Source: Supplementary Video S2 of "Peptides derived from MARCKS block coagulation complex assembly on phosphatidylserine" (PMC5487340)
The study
The authors work with short peptides based on the lipid-binding effector domain (ED) of the protein MARCKS, already known to bind membranes rich in phosphatidylserine, a lipid that activated platelets expose on their outer surface. They test what these peptides do in blood coagulation.

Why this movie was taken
It is the peptide-treated sample of a whole blood flow assay; a companion movie shows vehicle control. Human citrated blood, pre-incubated with 1 µM D-MARCKS ED (the D-amino acid form) and recalcified just before the run, is pulled through a microfluidic channel over a patterned strip of fibrillar type I collagen at a wall shear rate of 100 s⁻¹. Blue: platelets (Pacific Blue anti-CD41 antibody). Red: fibrin(ogen) (Alexa Fluor 647-fibrinogen added to the blood, so the label does not by itself separate fibrinogen from fibrin). Green: the peptide, labelled with NBD. Single merged view, epifluorescence, 40× objective. The movie covers 10 min in 179 frames; no clock is printed. Scale bar 50 µm.

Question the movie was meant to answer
With this peptide present, how do the platelet, fibrin(ogen) and peptide signals change over time on the collagen surface, and where is each found relative to the others?

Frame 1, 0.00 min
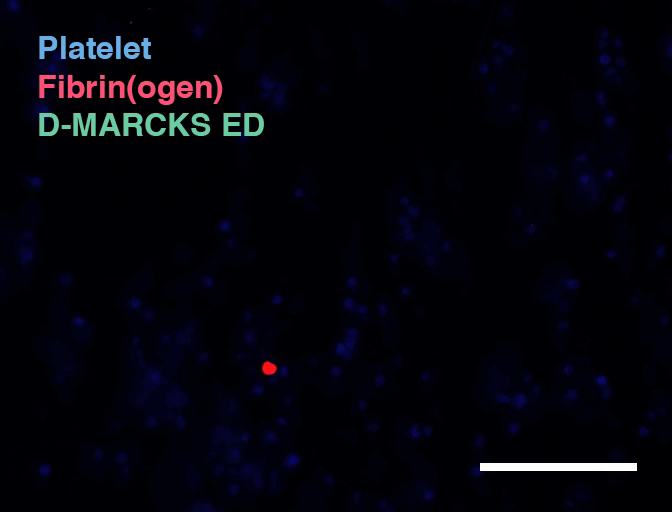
When blood meets exposed collagen, platelets tether and adhere through von Willebrand factor–GPIb, GPVI and integrin α2β1, then release ADP and thromboxane that recruit more platelets, which αIIbβ3 bridges together with fibrinogen. A strongly stimulated subset, driven by collagen plus thrombin and sustained calcium entry, scrambles its membrane and exposes phosphatidylserine. Tenase and prothrombinase assemble on that lipid, and the resulting thrombin turns fibrinogen into fibrin. Recalcification has just restored the calcium these complexes need. D-MARCKS ED, a basic peptide, could mark the phosphatidylserine-exposing platelets and perhaps shield that lipid from clotting factors; the movie asks where it binds and whether fibrin still forms.

At the start, the system is in early adhesion. CD41-labelled platelets sit as dim, mostly single cells a few micrometres wide, with some loose groups and short rows that probably follow collagen fibrils or the flow. No thick aggregates have built up. The peptide gives no visible signal on these platelets; it is detectable only as two barely visible points on open surface near the field edge, so substantial phosphatidylserine exposure is not yet evident. Fibrin(ogen) shows no fibres, only one compact, intense spot about 4 to 5 µm across among the platelets; this is probably a pre-formed clump of labelled fibrinogen rather than fibrin made here, and its persistence will be informative.

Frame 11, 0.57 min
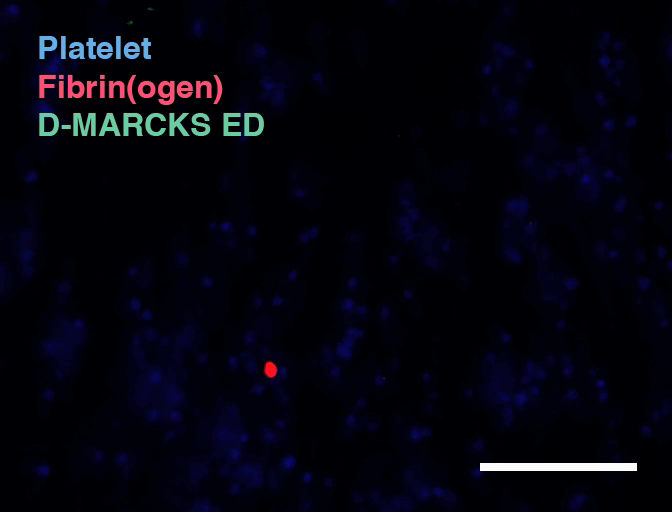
The platelets are moving from scattered adhesion to recruitment. Many of the first single cells hold their positions under flow, so they are firmly attached, while newcomers settle mostly beside them. A loose group nearly 20 µm long has formed around one formerly isolated platelet, and the nearby cluster closer to the scale bar has filled in. Local ADP and thromboxane, with activated αIIbβ3 binding fibrinogen, probably drive this, although shared collagen patches could also explain it. CD41 signal within the groups remains dim and diffuse, suggesting small, loose, possibly slightly out-of-focus aggregates.

The fibrin(ogen) clump stays anchored, turning slightly without growing or sending out fibres, which supports a pre-formed clump. No fibrin network is visible. The two peptide points present from the start have brightened into specks about a micrometre wide, away from the main platelet groups; they could be small membrane fragments or peptide aggregates that are collecting more peptide. Platelets show no clear peptide labelling, so substantial phosphatidylserine exposure is not yet evident.

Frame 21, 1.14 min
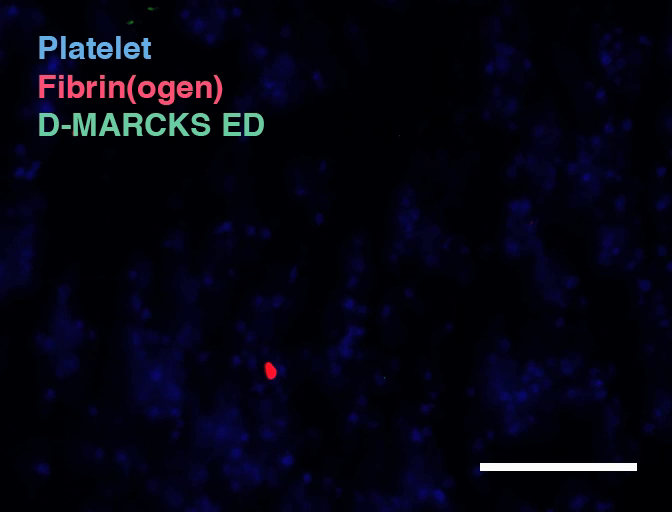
The platelets continue to recruit others onto those already attached, so loose groups are becoming small aggregates. CD41 signal broadens and merges within the patches beside the fibrin(ogen) clump and at the field edge, while several single platelets and pairs between them keep their places. A cluster has appeared upfield of the label-side groups, and a few newcomers fill gaps. The growth is gradual, and its haze probably comes from platelets stacking above the focal plane. Several patches lengthen along a shared axis, probably the flow direction, as expected if arriving platelets are caught by αIIbβ3 on activated ones, although collagen fibril alignment could contribute.

The fibrin(ogen) clump narrows and elongates slightly in place, which fits a deformable or pivoting particle better than polymerisation; no fibres extend from it. The two peptide specks stay put, so they are surface-bound, but the growing aggregates remain unlabelled. Adhesion and aggregation are therefore ahead of any detectable peptide binding or fibrin formation.

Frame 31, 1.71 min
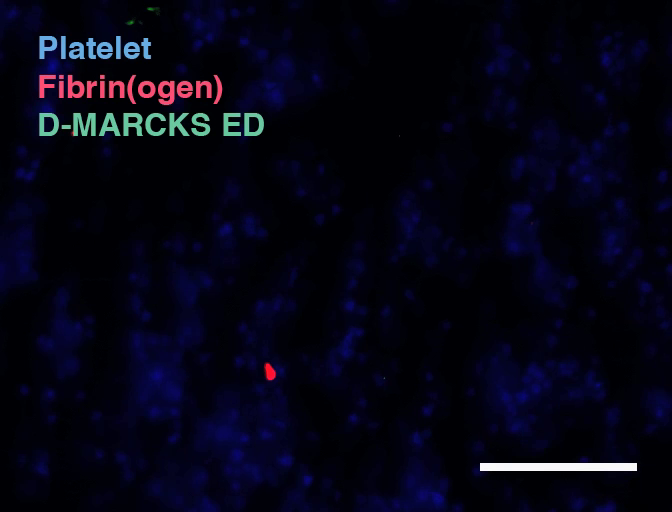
Platelet recruitment continues slowly, mainly at sites that already hold adherent cells. The patch to the side of the fibrin(ogen) clump fills in along its flank, the loose group above the clump gains members, and a few new single platelets settle on open collagen. Most earlier cells keep their places, which suggests stable integrin-mediated adhesion. The patches widen without their CD41 signal becoming much stronger, so these aggregates are probably still thin and loosely packed.

The peptide shows the more informative change: its two anchored specks have become brighter and a little larger, now irregular flecks a few micrometres long. They are therefore collecting more peptide or peptide-bearing material. Phosphatidylserine-rich membrane from a damaged or procoagulant platelet could do this, but so could a growing peptide aggregate, and no clear CD41 signal lies beneath them to decide. The main platelet patches remain unlabelled.

The fibrin(ogen) clump tapers at one end but sends out no fibres, so there is still no sign of local fibrin polymerisation.

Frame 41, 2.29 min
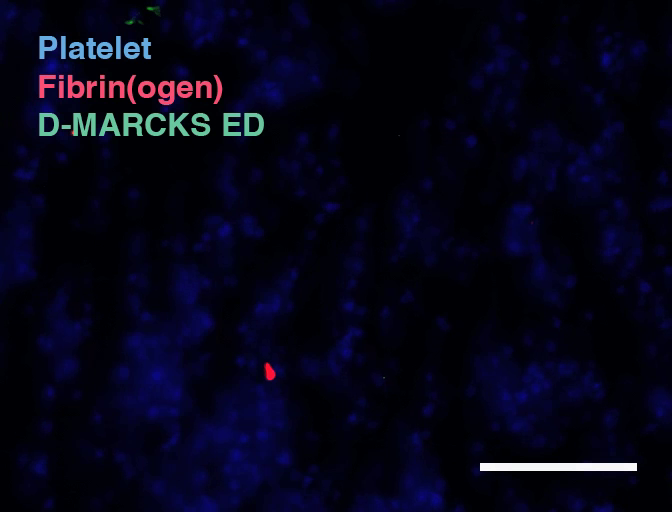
Neighbouring platelet aggregates are now beginning to join. The patch to the side of the fibrin(ogen) clump fills in and spreads toward the cluster just upfield of it, so their CD41 signals nearly meet, and the aggregate below the clump widens. The loose group above the clump extends into a slanting strand as platelets fill the gap toward an outlying cell. Platelets are probably being caught by activated αIIbβ3 on cells already attached, with a collagen fibril perhaps guiding the strand. The platelet-covered area grows by about half while CD41 within patches rises by about a quarter and stays hazy, and bare surface remains between patches, so packing still looks loose.

The two peptide flecks hold their places and keep enlarging at least as fast as before, with a small third fleck beside them. A dim CD41-labelled cell has now settled between them and stays, which gives the first hint that this peptide-binding material lies on or beside a platelet; phosphatidylserine-rich membrane becomes more plausible, though a platelet caught on a peptide aggregate would look similar. The merging aggregates still show no peptide, so aggregation is proceeding without detectable phosphatidylserine exposure, although weak binding could be missed.

The fibrin(ogen) clump is essentially unchanged and no fibres appear. Little thrombin may have formed yet, but this movie alone cannot attribute that to the peptide.

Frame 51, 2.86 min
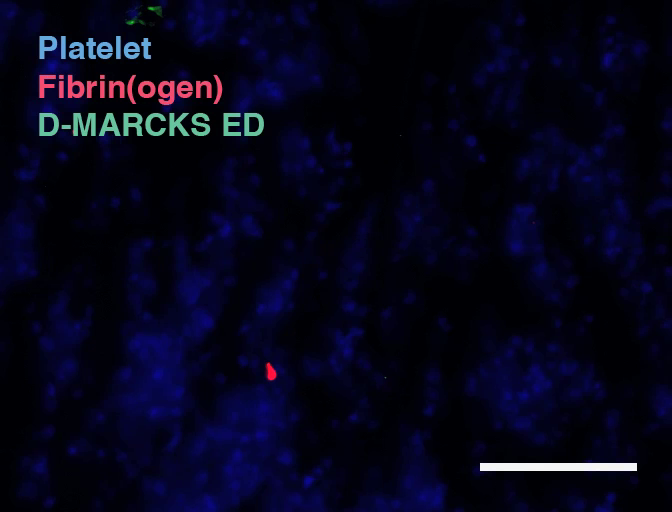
Platelet aggregates are now consolidating. The patch beside the fibrin(ogen) clump has joined the cluster just upfield, and its CD41 signal is smoother, with single cells harder to pick out. Continued capture through αIIbβ3 probably drives this, perhaps with early contraction. The strand above the clump thickens into a compact, slanting aggregate at its base, while the outlying cells ahead of it hold their places across a faint, thinly populated gap. New platelets are therefore being captured mostly on the aggregate itself.

The peptide flecks roughly double in labelled area. Thin extensions now reach around the platelet that lies between them, whose CD41 signal has become clearer. In other work, collagen-stimulated platelets form thin procoagulant-spread membranes that expose phosphatidylserine (PMC6012506); spreading membrane of that kind would fit these extensions, but a growing peptide aggregate that has trapped a platelet remains possible. The large aggregates remain unlabelled by peptide, and the fibrin(ogen) clump is unchanged and without fibres.

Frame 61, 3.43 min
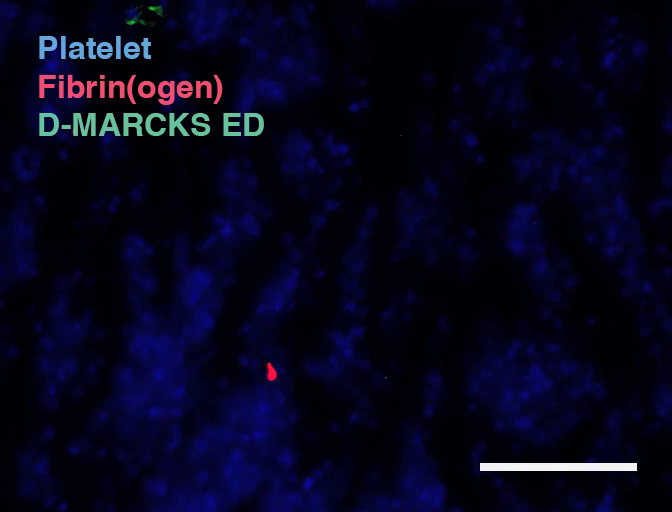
Platelet aggregates are still growing by slow accretion, without a change of phase. The merged aggregate beside the fibrin(ogen) clump becomes somewhat denser in CD41 signal, mainly along its upfield arm, while gaps and dark lanes between aggregates persist. Above the clump, single platelets settle in the gap between the compact slanting aggregate and the outlying cells, which have stayed attached, so a thin line of cells now nearly spans it. This suggests capture by cells already in place, probably along a collagen fibril or through αIIbβ3 bridges. A few platelets also settle near the label-side groups. Growth is therefore still biased toward occupied sites, with little sign of strong contraction.

The peptide flecks go on expanding, by about a quarter in area, around the same CD41-labelled platelet. Binding sites there are therefore still being added or uncovered, as a spreading procoagulant membrane or a growing peptide aggregate would do. The large aggregates remain peptide-negative. The fibrin(ogen) clump is unchanged and fibre-free, so aggregation continues without detectable fibrin.

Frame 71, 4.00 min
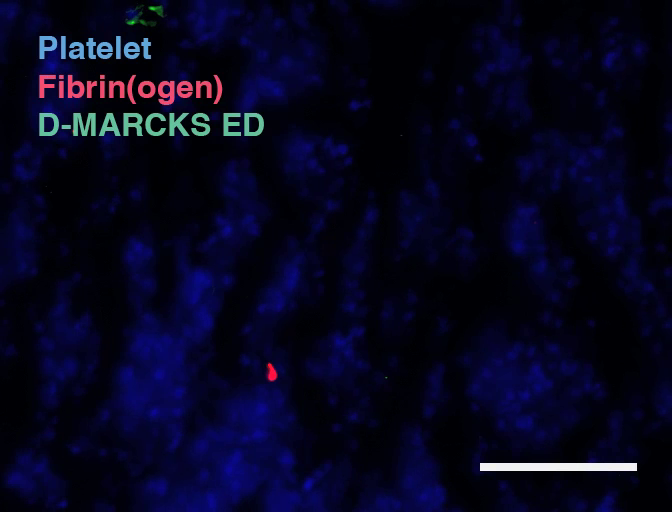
Platelet aggregates continue to grow, more at their margins than in their cores. The CD41 signal rises only slightly inside existing patches, including the large one beside the fibrin(ogen) clump and the cluster near the scale bar, where single cells are harder to pick out, while the area covered by platelets still increases by about an eighth. Below the labels, two neighbouring groups have filled in to form a nearly continuous patch. Above the clump, the slanting aggregate has reached upfield by about 5 µm, taking in platelets that had settled in the gap, so those captures were stable. αIIbβ3-mediated capture and packing probably account for this; any actomyosin contraction is not separable here. The lanes between aggregates stay open.

The peptide flecks keep enlarging in place, by about a third, around the platelet between them, while the large aggregates remain essentially peptide-negative. The fibrin(ogen) clump is unchanged and fibre-free. Tighter platelet packing has therefore not been accompanied by detectable phosphatidylserine exposure within the large aggregates or by fibrin formation; without the control, the missing fibrin cannot be credited to the peptide.

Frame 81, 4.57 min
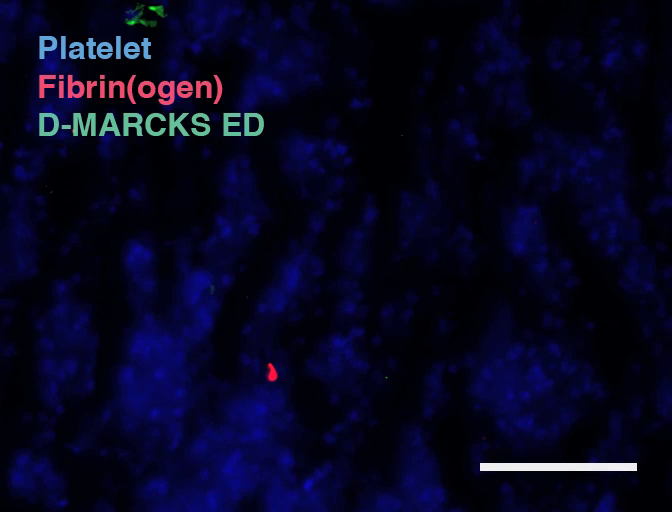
The system now shows its first clear peptide binding at the edge of a large platelet aggregate. On the upfield arm of the merged aggregate beside the fibrin(ogen) clump, where CD41-labelled platelets border an open lane, a faint peptide patch about 1.5 to 2 µm across emerges by 4.3 min, then stays in place and becomes clearer. This gradual gain fits peptide collecting on one platelet or membrane fragment that has begun to expose phosphatidylserine, as strong collagen and calcium signalling can cause. A small peptide particle caught from the flow remains possible, because the signal is barely above background. Nearly all other platelets are still unlabelled, so any exposure is rare and local.

The aggregates keep their general layout, with slightly denser cores, slowly filling margins and open lanes, so growth continues. The older peptide flecks grow markedly, from about 13 to 20 µm² in total, as angular sheets around the platelet between them. The fibrin(ogen) clump is unchanged and no fibres form, including beside the new peptide patch.

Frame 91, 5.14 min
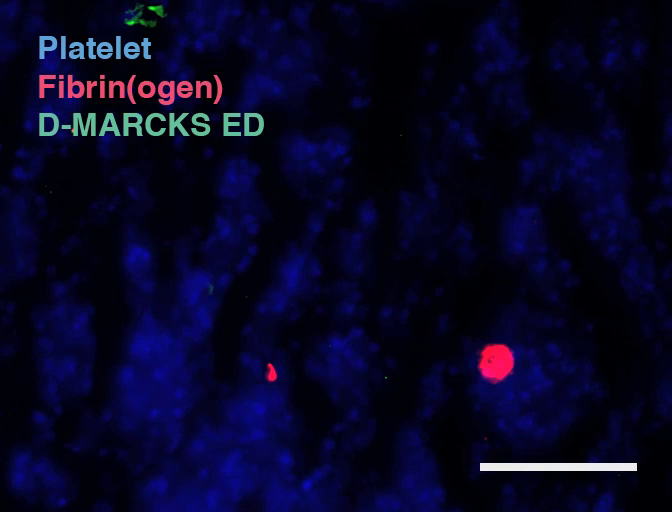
The fibrin(ogen) channel changes abruptly, probably by arrival rather than polymerisation. A round, intensely labelled body about 11 to 12 µm across appears at the edge of the platelet aggregate near the scale bar. It is absent in the image taken about 17 s earlier, then present as a compact body with no fibres extending from it, whereas fibrin growing from local thrombin would be expected to build up progressively as strands. It was probably carried in by the blood, as a pre-formed fibrinogen clump (possibly enlarged by defocus) or a leukocyte or damaged cell that took up the label; its size and roundness would suit a leukocyte. Seen only once so far, it may be attached or merely passing.

The aggregate beneath it shows no preceding fibrin(ogen) gain and no peptide. The faint peptide patch on the merged aggregate's upfield arm persists and brightens a little, and the older flecks keep growing, so binding remains rare and local. Platelet accumulation is picking up: CD41 signal spreads at the aggregate margins somewhat faster than over the previous two minutes, although the lanes stay open. The original clump stays anchored and fibre-free.

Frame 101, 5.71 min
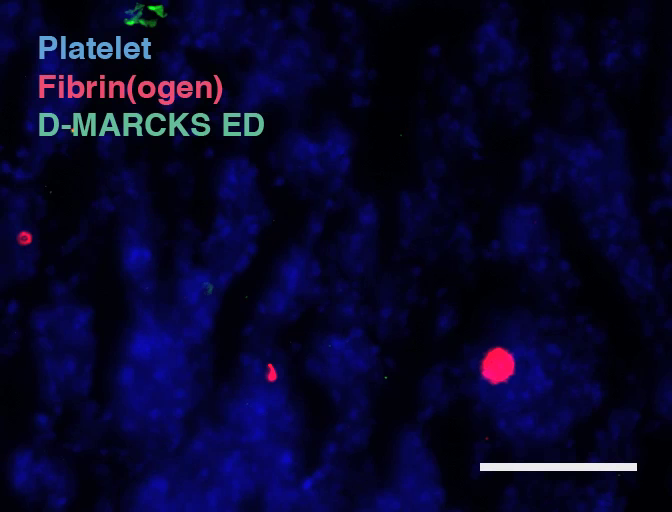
Blood is still delivering fibrin(ogen)-labelled bodies to the platelet surface, and these now stick. The round body near the scale bar is held against flow, so it is attached rather than passing. It creeps a little over a micrometre across the interval, toward the middle of the aggregate beside it, and becomes slightly smaller, as a cell settling into or being drawn onto the platelets might. Its lack of strands still argues against local polymerisation. A second body, a ring about 5 µm across, appears on a thin platelet patch at the field margin between one image and the next and stays. Its dim centre suggests fibrin(ogen) coating the outside of a cell, large platelet or vesicle. Procoagulant platelets can carry such coats, but no peptide is detectable here, so phosphatidylserine exposure is unsupported.

Platelet accumulation has sped up. The CD41-covered area rises from about 34% to 40% of the field, roughly twice the pace of two minutes earlier, mostly at the margins of existing aggregates; haze from platelets stacked above the focal plane probably contributes, but the lanes stay dark. The peptide patch on the merged aggregate's upfield arm becomes broader and more curved, hinting at binding around the rim of a rounded platelet or membrane fragment. No fibrin network is visible.

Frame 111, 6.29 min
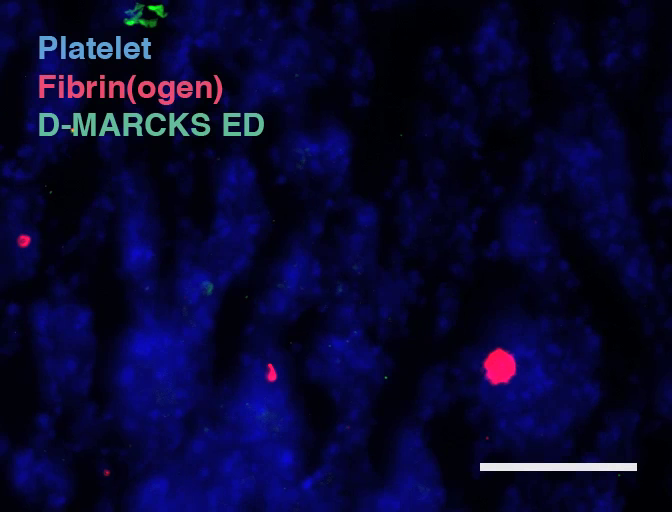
Peptide binding is starting to spread from one site to several, all on CD41-labelled aggregates. The patch on the merged aggregate's upfield arm fills out to a rounded spot about 3 µm across, the size of a single platelet, which strengthens the reading of peptide coating a phosphatidylserine-exposing platelet or large fragment. Very faint new peptide signal also appears in the aggregate just below the original fibrin(ogen) clump, in the cluster beside the label and as specks on the aggregates between. Scattered platelets are probably beginning to scramble their membranes after sustained collagen and calcium signalling. The weakest of these signals are seen in only one image, so persistence will decide.

Platelets keep accumulating quickly, with the CD41-covered area rising from about 40% to 47% of the field while the lanes stay open.

Fibrin(ogen) does not follow the peptide. The large round body stays attached but its edge becomes scalloped, the ring shrinks slightly as its centre fills, and a new speck about 2 µm wide appears at the lower aggregates. None sends out fibres, and the original clump is unchanged.

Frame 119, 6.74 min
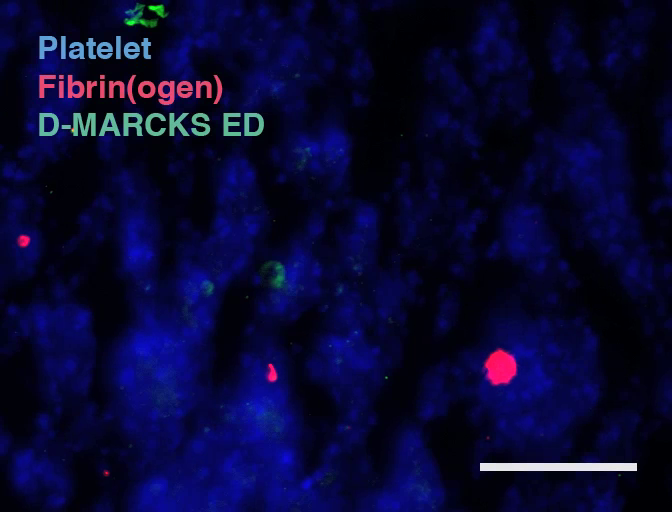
Peptide binding is now clearly increasing on the platelet aggregates, and its form points to membrane. A rounded, partly hollow structure about 8 to 9 µm across appears at an aggregate's edge, bordering the open lane upfield of the original fibrin(ogen) clump. One image earlier, about 17 s before, only a few faint peptide marks lay near its lower border. Its rim is brighter than its centre, as expected for peptide coating a surface. Elsewhere, platelets in aggregates on collagen swell into phosphatidylserine-exposing balloons (PMC5459805); this is probably one, though sudden arrival of a damaged cell or large vesicle is equally possible, because any swelling would have fallen between two images.

The weak signals from the last interval persist and strengthen slightly in the cluster beside the label and below the clump, favouring real, scattered phosphatidylserine exposure. Most CD41-labelled area remains unlabelled, while that area itself is still expanding.

Fibrin(ogen) does not accumulate at the new ring, and the attached bodies stay compact and fibre-free. Peptide binding is therefore rising without detectable fibrin.

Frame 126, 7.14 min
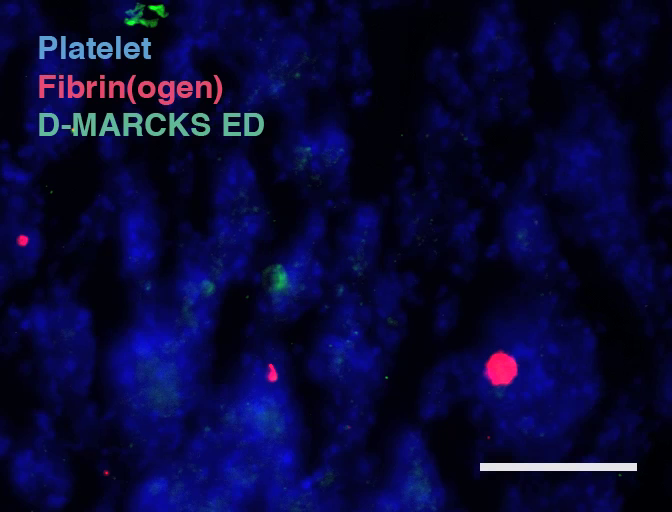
Phosphatidylserine exposure is probably spreading through the platelet aggregates, because peptide now collects at many CD41-labelled sites rather than a few. The gain is gradual: grainy specks and diffuse patches strengthen in the merged aggregate, below the original clump and in the cluster by the label. New peptide signal also builds up in the previously unlabelled aggregate upfield of the large round body. The open lanes stay almost peptide-free, so the binding is tied to platelets or their fragments, not bare collagen. The diffuse part may come from labelled platelets above focus.

The balloon-like structure brightens, mainly on one side, and shifts about 2 µm while staying attached, as a soft, tethered membrane body might.

CD41-covered area is still rising, but more slowly than in the preceding intervals. The round fibrin(ogen) body itself begins to take up peptide, more than the aggregate around it, and a faint peptide patch lies beside it. Exposed membrane on a trapped cell would explain that better than a pure fibrinogen clump. No fibres form there or elsewhere. That would fit peptide shielding procoagulant lipid, though low thrombin generation could look the same.

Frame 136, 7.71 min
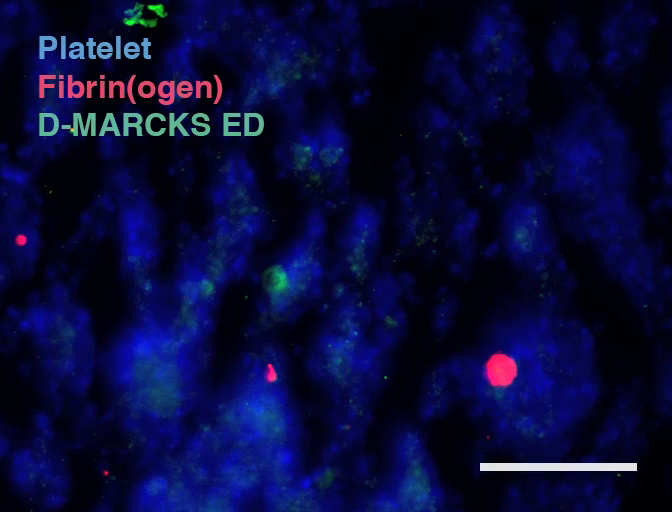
More platelets are probably becoming procoagulant, as peptide binding spreads into aggregates that had little or none. The aggregate between the field-margin fibrin(ogen) body and the large merged aggregate gains a grainy patch, and faint specks appear in the platelet mass around the large round body. Existing patches also strengthen in the merged aggregate and its upfield arm. The rise runs steadily through the interval, and the peptide-positive area roughly triples, from about 2% to more than 5% of the field, nearly all of it on CD41-labelled platelets.

In the cluster by the label, the peptide resolves into two adjoining rounded patches about 6 µm across with faint rims. These resemble the larger balloon-like structure, which keeps its place and hollow rim. Unlike that structure, they emerged from weaker signal already in the aggregate, which favours local membrane scrambling and swelling over arrival from flow.

Platelet coverage now rises only slowly and the open lanes persist, so binding is increasing faster than recruitment. The large round fibrin(ogen) body continues to gain peptide. The fibrin(ogen) bodies stay attached and fibre-free, so peptide-rich platelet regions still show no detectable fibrin.

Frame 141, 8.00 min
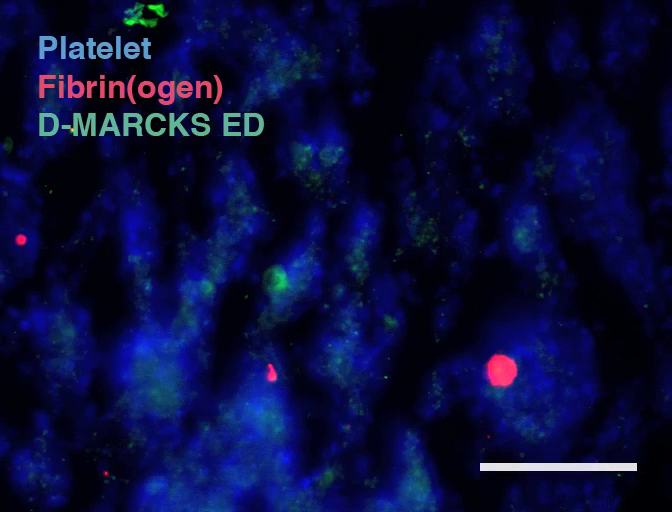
Peptide binding is extending to more of the platelet surface, which suggests that phosphatidylserine exposure is no longer confined to a few aggregates. Fine, grainy peptide signal now marks the aggregates far upfield of the large round fibrin(ogen) body and strengthens along the thin platelet strip leading down toward it. The grains are smaller than whole platelets, so the peptide may be coating shed microvesicles or patches of membrane, as well as cells. The peptide-positive area nearly doubles, to about a tenth of the field, within about 17 s, so the rise is accelerating across many aggregates.

Below the balloon-like structure, a faint peptide trail becomes clearer across the narrow gap toward the original fibrin(ogen) clump. It could be membrane shed or drawn out by flow, or thinly spread platelets; CD41 there is too weak to tell. The balloon and the paired rounded patches hold their shape.

The fibrin(ogen) bodies stay fibre-free, even where peptide-labelled platelets lie beside them, and the large round body itself binds still more peptide.

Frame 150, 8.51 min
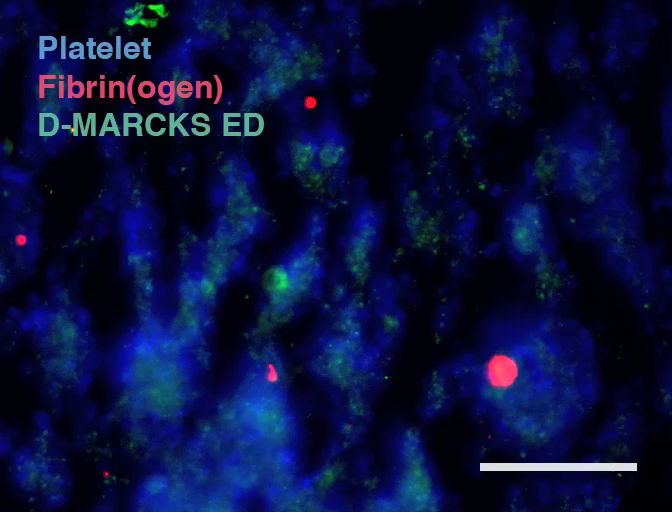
Phosphatidylserine exposure is probably now common across the platelet aggregates, since peptide fills in existing sites more than it founds new ones. Grainy signal thickens along the merged aggregate's upfield arm and beside the balloon-like structure. It also spreads through much of the platelet mass around the large round fibrin(ogen) body, which earlier held only specks. The peptide-positive area grows from about 10% to 16% of the field between successive images about 17 s apart. Peptide still follows CD41-labelled patches and leaves the open lanes dark. The paired rounded patches keep their rims, which supports membrane-coated, swollen platelets, and the balloon stays anchored.

Another compact fibrin(ogen) body, about 4 µm across, appears just upfield of those paired patches. Like the earlier bodies, it was probably delivered by flow, not polymerised locally. It is recorded in only one image here, so whether it is held or passing cannot yet be judged. No fibres extend from it or from the peptide-rich platelets, so widespread peptide binding still comes without a detectable fibrin network.

